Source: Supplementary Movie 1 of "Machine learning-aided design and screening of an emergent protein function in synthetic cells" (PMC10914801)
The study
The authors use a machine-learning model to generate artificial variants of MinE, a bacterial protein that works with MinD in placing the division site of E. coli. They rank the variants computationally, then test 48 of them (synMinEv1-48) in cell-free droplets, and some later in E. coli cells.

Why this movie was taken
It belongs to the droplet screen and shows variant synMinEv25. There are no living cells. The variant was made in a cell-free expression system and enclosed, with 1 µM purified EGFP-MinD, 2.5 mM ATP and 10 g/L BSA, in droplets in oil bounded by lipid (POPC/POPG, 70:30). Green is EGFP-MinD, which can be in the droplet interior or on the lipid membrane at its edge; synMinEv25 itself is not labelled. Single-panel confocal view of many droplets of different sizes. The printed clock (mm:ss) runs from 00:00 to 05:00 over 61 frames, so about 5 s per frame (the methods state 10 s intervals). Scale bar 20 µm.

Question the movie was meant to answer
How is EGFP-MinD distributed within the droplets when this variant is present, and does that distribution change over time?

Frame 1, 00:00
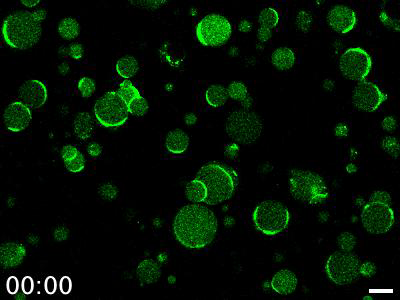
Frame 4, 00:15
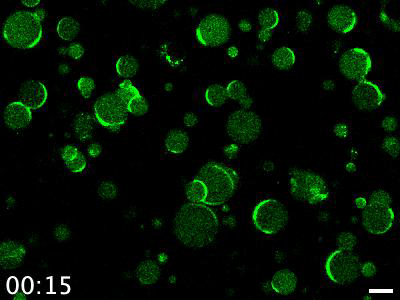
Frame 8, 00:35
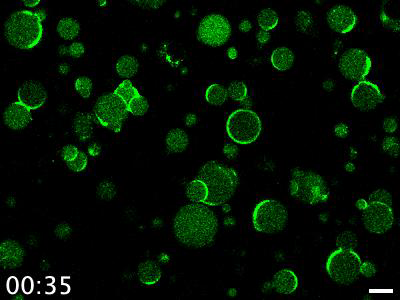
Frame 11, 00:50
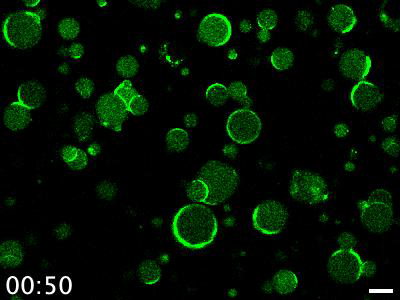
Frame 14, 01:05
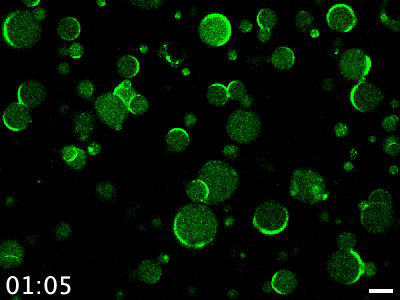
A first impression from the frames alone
One droplet appears to change from pole switching to a circulating MinD wave. Frames: the left crescent faded by about 00:35, the droplet was evenly filled at 00:40-00:50, and MinD rebound on the right flank at 01:00. That is a switch through solution. From then on a crescent was always visible and moved right, bottom (01:50-02:00), left (02:25), top-left (02:50-03:05), right (03:20-03:40), bottom (04:00), left (04:15-04:20), top (04:50-05:00). One turn takes roughly 120-140 s and no second fully even state is seen. Inference: both modes are open to the same droplet at fixed total protein and size, so differing MinD-to-MinE ratio or diameter need not be the whole reason the modes coexist. The system may be bistable, or relaxing from standing to travelling behaviour.

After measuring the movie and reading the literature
Droplet's MinD wave switches once, then circles
In 1 of 19 measured droplets the MinD patch on the membrane came off into solution, reappeared on the opposite side, and then went round and round, a kind of change that earlier droplet studies had already described.

What cannot be settled comes first: a lasting change of mode, bistability, or relaxation. One droplet, one switch and one optical section cannot show any of these; z-stacks and longer recordings would be needed.

What is seen: in 1 of 19 droplets measured, a crescent of MinD on the left membrane faded by 35 s, the disc was almost evenly filled at 40-55 s, MinD rebound along the right flank at 60 s, and a crescent then went clockwise for the rest of the movie, about 110-125 s per turn. Focus, frame repeats and saturation do not explain it.

Did MinD dissolve, or did the wave pass above or below the section? The timing fits either. The brightness favours release: the interior rose by 16-18 units and the section kept 0.95 of its light. In the two same-sized droplets whose crescents vanish, all 9 episodes had a smaller rise (-1 to +7) and lost more light (0.75-0.91). A clear pole switcher showed the release signature in 3 of 3 episodes. Against this, the rise is smaller than a rough prediction for full release, and one correlation places the droplet between switchers and tilted waves. My first draft treated droplet A as a simple pulser; it probably has patches out of the section, so light retention is suggestive, not decisive. I put real release at about 85%.

The first reader's story needs narrowing. The crescent was already moving clockwise before it faded, so there was one switch, not a switching phase. Rotation was uneven, stalling at 85-100 s and weakening again at the end. Repeated partial releases within a rotating wave are possible, but the speed test did not distinguish them from an ordinary rotator. The v4 control has no waves and cannot test the point.

The source paper names both wave types and plots one alternating v25 droplet; the text passages, Figs 1, 3 and 4 and Supplementary Fig. 6 show no droplet changing mode. The change itself is known: Kohyama et al. 2019 saw pulsing become pole-to-pole and settle into travelling waves in droplets, and Takada et al. 2022 found about 70% of standing waves converting at 1 µM MinE, with hysteresis. So it was known that size and composition alone need not fix the mode. What remains is one unreplicated example with a designed MinE.

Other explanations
1) Tilted rotating wave, crescent passing above or below the section (about 12%). For: left to right in about 45 s fits the later rotation speed; it was already moving; a narrowing crescent is expected as a cap leaves the plane; the rise is smaller than predicted. Against: interior rise and retained light compared with 9 of 9 same-radius episodes; interior centroid does not sweep from left to right during frames 8-12, though this last test had no positive control, as L shows no sweep either. 2) Uneven rotating wave with repeated partial releases, no one-way conversion (about 35%; overlaps the kept claim). For: interior peaks near 47, 92, 165 and 300 s and stalls at 85-100 and 285-300 s. Against or neutral: the speed-interior correlation (-0.43, autocorrelated frames) also occurs in ordinary rotator K (-0.45), though not in D or H. 3) Nudge from a passing small droplet at upper right in about frames 9-25, roughly 8 px clear: about 5%, no contact seen. 4) Imaging artefact (<3%): frame differences even at 5.8-6.9, saturation at most 1.2% in the frame groups checked, section radius stable.

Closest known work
PMC6667215 (opened; Kohyama 2019 eLife) is nearest: in microdroplets pulsing 'transforms to pole-to-pole oscillation, and then, settles into traveling waves', in experiment and in simulation with or without noise. Same: droplets, membrane and interior followed, direction of change. Differs: not synMinEv25; followed from wave start. PMC9177070 (opened; Takada 2022 Sci Adv): at 1 µM MinE all waves start standing and about 70% convert after about four oscillations; MinD:MinE balance sets the mode; temperature shifts switch it back, with hysteresis. Same: conversion and history dependence in one droplet. Differs: MinD seen through MinC. PMC13116265 (opened): mode fraction does not change with droplet size; no single-droplet switch in the passages read. PMC7066863 is not in the open collection, not read. Left as new: only one unreplicated example with a machine-designed MinE.

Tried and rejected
Pure tilt as the whole explanation: disfavoured. Droplet A as a simple global pulser, as my first draft had it: withdrawn. Its interior dips between rings as well as during them and its section light falls to 0.50-0.56 when the rim is empty, so part of its cycle is probably out of the section. Retained section light is therefore not required for release, only suggestive of it. Interior-speed coupling as proof of a mixed mode: control K shows it too. L as a second converting droplet: its even phases lose light (0.77-0.80) and look tilted. N as the reverse conversion: section height unknown, passing neighbours, last episode -47. R and G also have empty phases with an interior rise (up to +13 and +27), but both touch neighbours. K and P, small rotators, keep correlation of light and rim at 0.14-0.15, so that measure alone does not identify switchers. Interior centroid sweep: no positive control; its script stopped on an index error before O's noise estimate and second episode.

